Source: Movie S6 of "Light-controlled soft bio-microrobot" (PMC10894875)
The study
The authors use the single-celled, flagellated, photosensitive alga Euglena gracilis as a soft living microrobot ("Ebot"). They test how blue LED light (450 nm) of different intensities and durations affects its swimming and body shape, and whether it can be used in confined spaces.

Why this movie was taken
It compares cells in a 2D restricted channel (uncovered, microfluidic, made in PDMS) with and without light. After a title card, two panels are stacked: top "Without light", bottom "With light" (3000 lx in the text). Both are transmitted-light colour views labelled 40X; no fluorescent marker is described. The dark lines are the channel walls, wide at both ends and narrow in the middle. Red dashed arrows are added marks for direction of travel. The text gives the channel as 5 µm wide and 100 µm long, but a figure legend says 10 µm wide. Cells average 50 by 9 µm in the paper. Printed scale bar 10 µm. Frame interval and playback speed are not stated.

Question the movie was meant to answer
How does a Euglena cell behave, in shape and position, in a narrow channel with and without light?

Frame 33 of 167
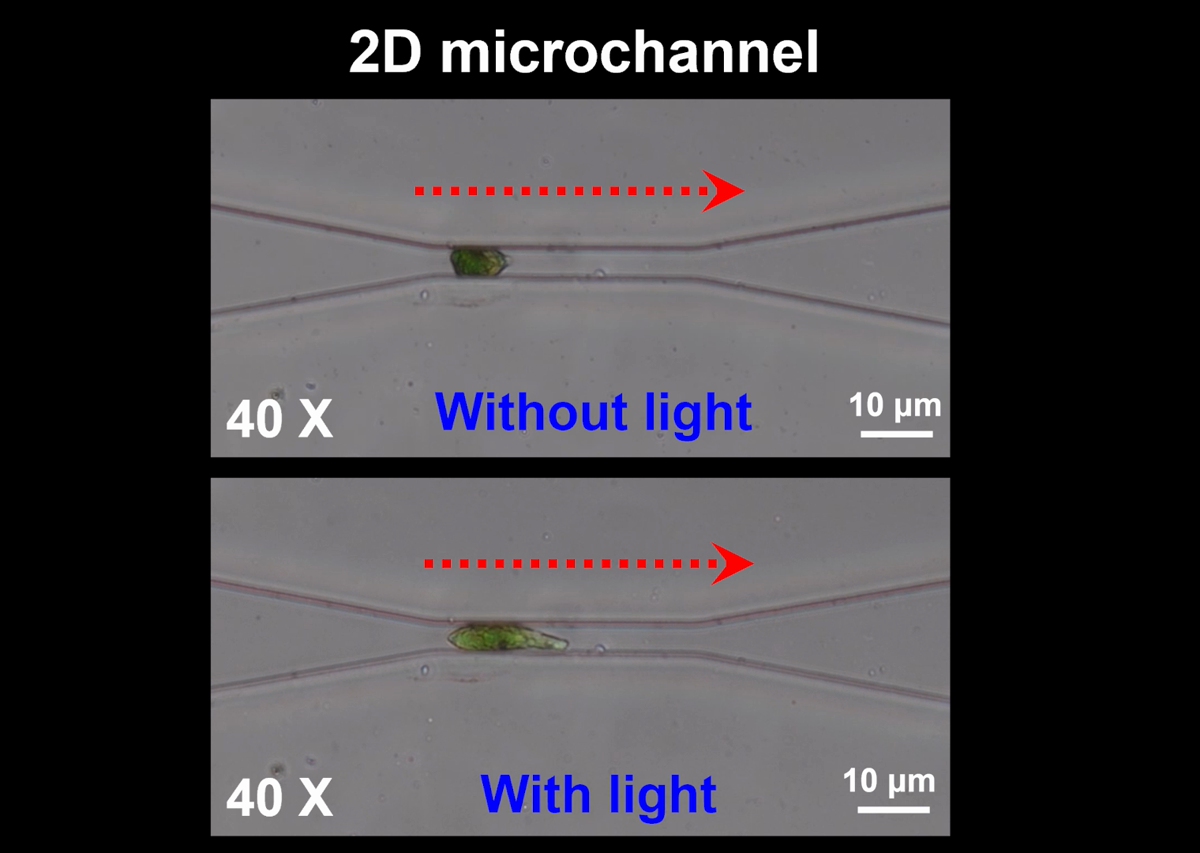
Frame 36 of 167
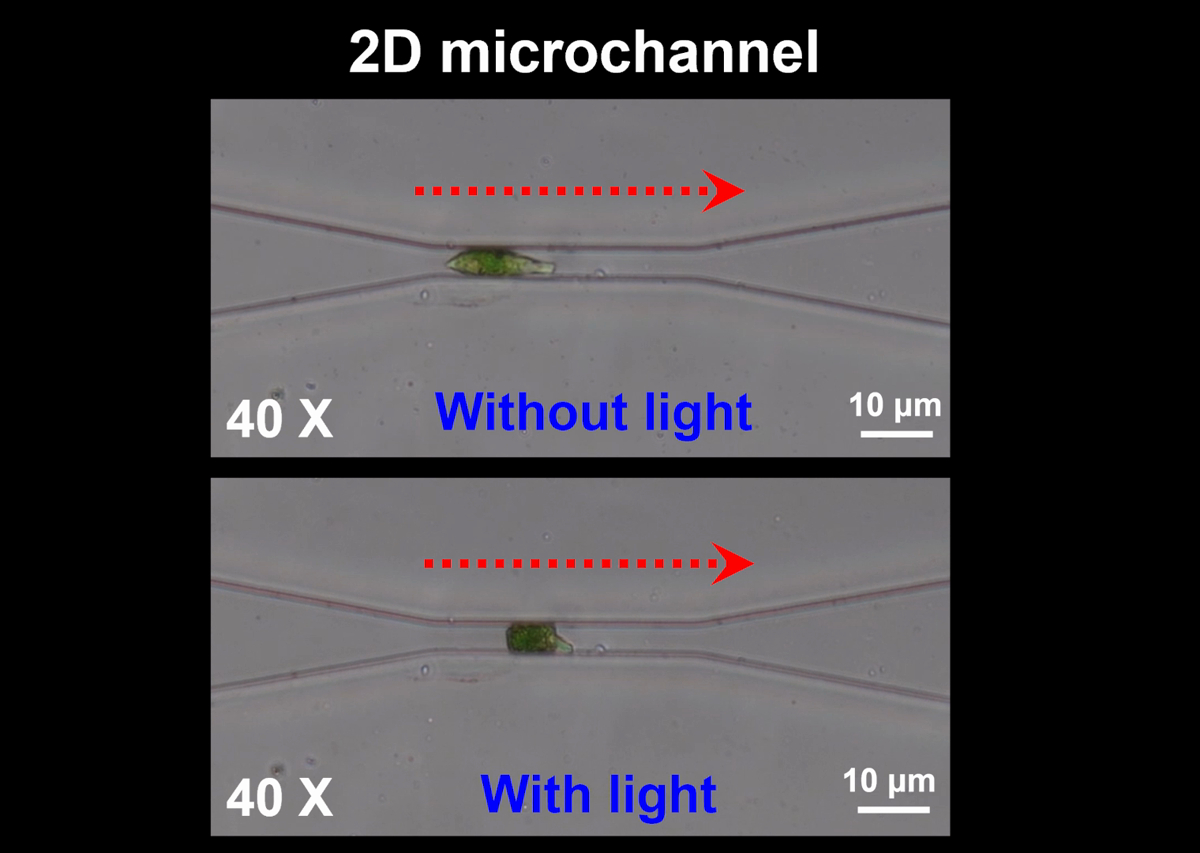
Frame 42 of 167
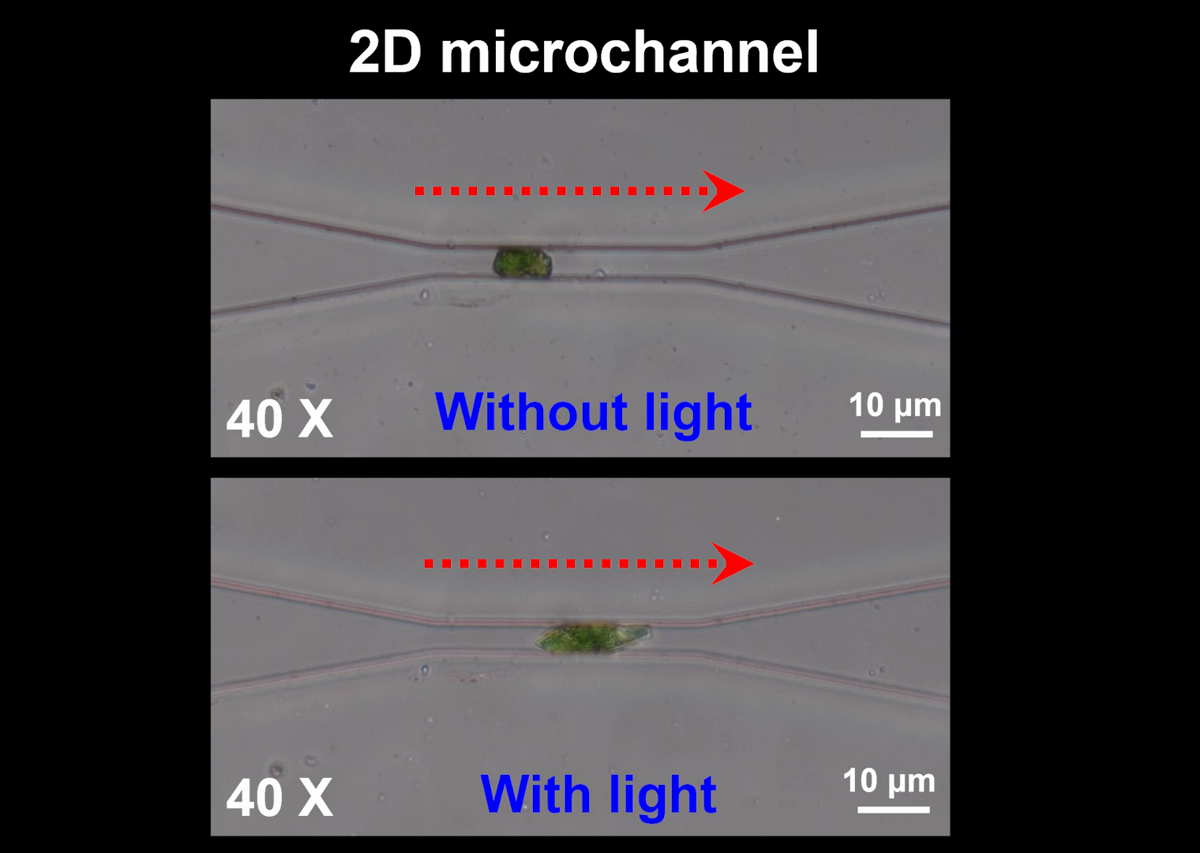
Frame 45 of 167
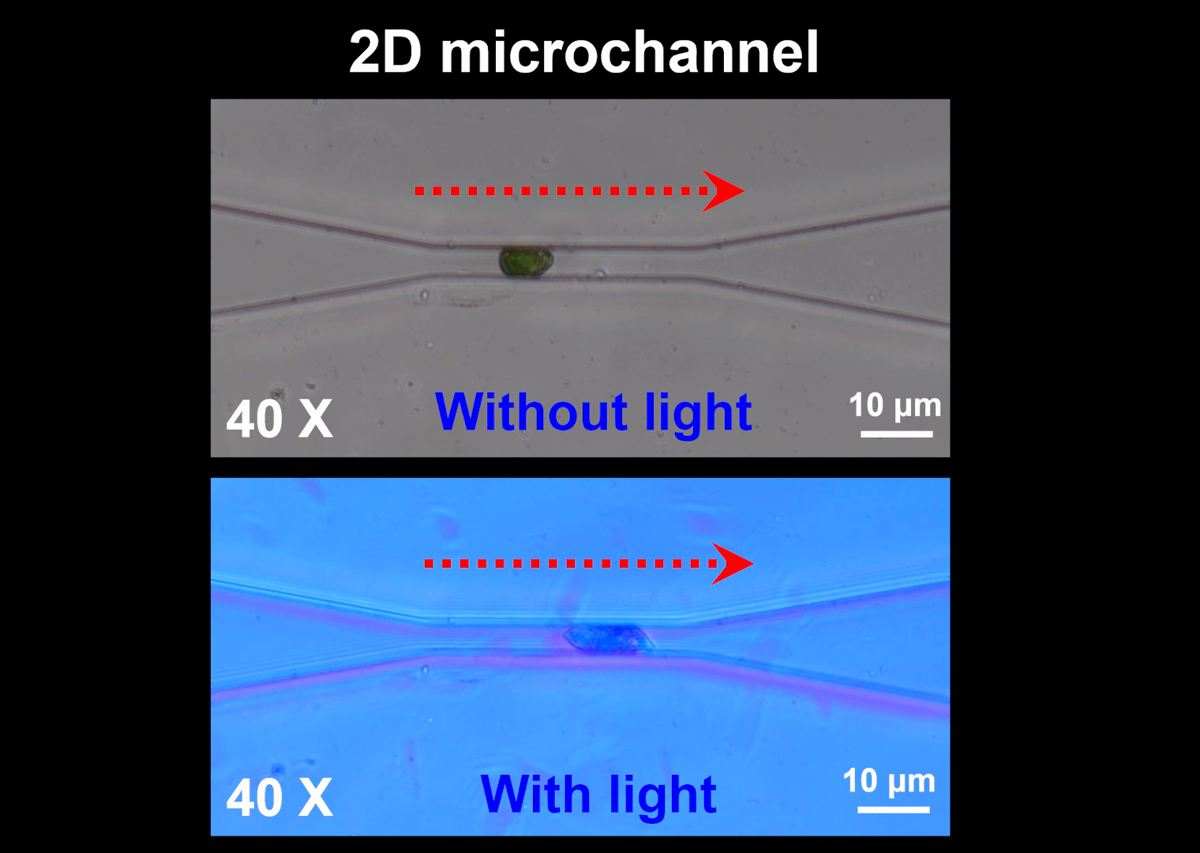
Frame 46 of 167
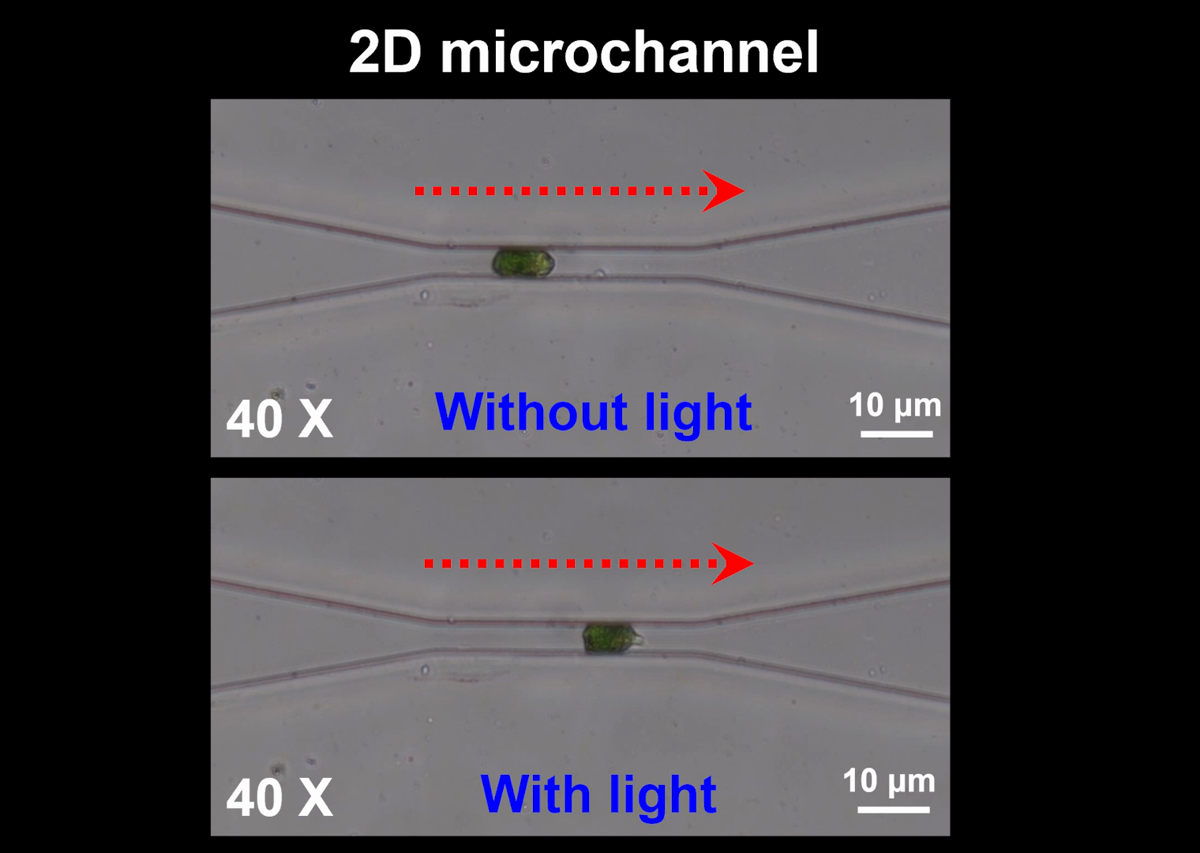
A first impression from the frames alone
Between pulses the lit cell almost stops contracting spontaneously, as if pulsed light entrains or resets metaboly. Seen: in the dark gaps and after the last pulse the lit cell never shortens by more than about a seventh, while the unlit cell in the same kind of confinement plugs the channel about ten times at irregular intervals. Inference: light may do more than add contractions. Each pulse could reset or discharge a spontaneous contraction cycle, leaving the cell refractory and free to glide while elongated. The alternatives are that this cell is simply less metabolic, or that the two clips play at different speeds.

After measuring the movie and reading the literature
Lit Euglena contracts only with its light pulses
In a narrow channel, one Euglena given six short blue flashes balled up once per flash and not in between, while one cell without flashes balled up irregularly; but in another movie only about one flash in six had this effect and the flashed cell balled up repeatedly in the dark, so this may just be a calmer cell.

What is missing comes first. To show that light suppresses contraction one needs the same cell's confined contraction rate before light, and its phase before each pulse. The movie has neither: eight pre-light frames at the entrance, one cell per condition, and six uneven pulses. The test in other movies could be run, and it went against a general rule.

A confined Euglena can shorten from a spindle into a plug that fills the channel. The observation, for this one lit cell, holds. It is live only in frames 17-90. It shortens below 70% of its extended length six times, each during a pulse or one frame after; six of six pulses have one and none of six gaps does. Moving these events around the clip matches this alignment at 2 of 66 shifts; the unlit trace shows no alignment, 3 of 9. The unlit cell contracts 21 times in its clip. The lit cell's gap pattern placed anywhere on the unlit trace catches 4-9 contractions, or 2-7 using only gaps in the narrow part. Short gaps alone are not unusual: unlit windows of 4-7 frames are quiet 19-43% of the time. Light did not raise the count over frames 25-90 (6 against 9). The clips appear to run at similar speed, about 2.7 s per frame.

Seen: the timing. Untested: the cause. A cell with low spontaneous activity whose contractions are evoked by light explains it (about 0.6), with selection by the operator as a further possibility.

Against any wider claim: in S8 only one of six pulses is followed by a clear contraction, and that lit cell contracts strongly in the dark about 20-45 frames after a pulse. It was also quiet in frames 22-42, before any light. In S7 two pulses are followed by shortening, but a partial dark contraction comes about six frames after the second. A refractory window could only be short (0.15), and entrainment is untestable.

The source paper reports light-evoked deformation, deformation in confinement without light, and a halved transit time. In the text, Fig. 3 and supplementary legends I found no count or timing of contractions between pulses; the Fig. S10 image could not be opened. The nearest opened papers besides it describe varied responses to repeated blue pulses in swimming cells (PMC5325543) and light or contact as triggers of euglenoid movement (PMC6283989). What is left as new is one cell's timing.

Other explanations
A. Short refractory period or discharge of a spontaneous cycle after each pulse. For: 0 events in 6 gaps; total not raised by light. Against: S8 dark contractions from about 20 frames after a pulse; S7 partial contraction about 6 frames after one; no pre-light rate. Only a short window (at most about 14 frames, roughly 40 s by inferred timing) is left. 0.15.

B. Entrainment or phase reset. Not testable: 6 unevenly spaced pulses (onsets 9, 9, 11, 14, 6 frames apart), no free-running phase. 0.03.

C. Operator selection: pulses given at chosen moments, or a smooth run chosen for the movie. Cannot be excluded; S8's 1 of 6 makes selection of a good S6 run more plausible. 0.15.

D. Different playback speed. Against: about 2.7 s/frame for both, no repeated frames while live, and it could not put 6 of 6 contractions on pulses. 0.04.

E. Looser confinement at the exit (77-90). Affects the last gap only; the other gaps, 33 confined frames, also have 0 events, and the unlit cell still contracts at the exit (152, 161-162, 165-166). 0.03.

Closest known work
PMC10894875 (source, opened): nearest. Same cells; reports contraction evoked by strong blue light and deformation in confinement without light. Left over: the timing of contractions relative to pulses (one cell) and the quiet gaps.
PMC5325543 (opened, passages read): repeated blue pulses (32 s on/off) on swimming E. gracilis, with switching between swimming and on-site rotation, varying between cells and weakening over hours. Same: pulsed blue light, cell variation. Differs: flagellar turning in open fluid, not contraction; no refractory period for metaboly in the passages read.
PMC6283989 (opened, passages read): euglenoid movement is thought to be a reaction to light, heat, chemicals or contact, and many cells show it in a microscopic maze. Differs: robot study, no pulse timing.
PMC11074283 (opened, passages read): commentary on the source, no timing data.
PMC11588070 (search listing only, not opened): light-dependent flagellar beat switching.
Searches returned nothing on pulse-reset metaboly.

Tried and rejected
Playback mismatch (frame counts against stated times; no repeats). Thresholds 0.65-0.85: 0.65 drops two pulse events; 0.75 adds frame 17; 0.80 adds small entrance and gap dips. Frame 42 of the lit panel gave a false length (whole-panel change) and was dropped; frames 91-167 of the lit panel excluded as a still. Green-only segmentation failed in S7/S8 when cells left view or an arrow changed colour; S8 re-measured by background difference, noisy near the overlaid arrow and in frames 17-42. S8 also jumps between frames 17 and 18 (cell in the channel, then in the chamber), so frames before 22 were not used. S7 lengths are limited by the bead and image edge. A check returned nothing and was rerun as; opening the supplement as images failed.

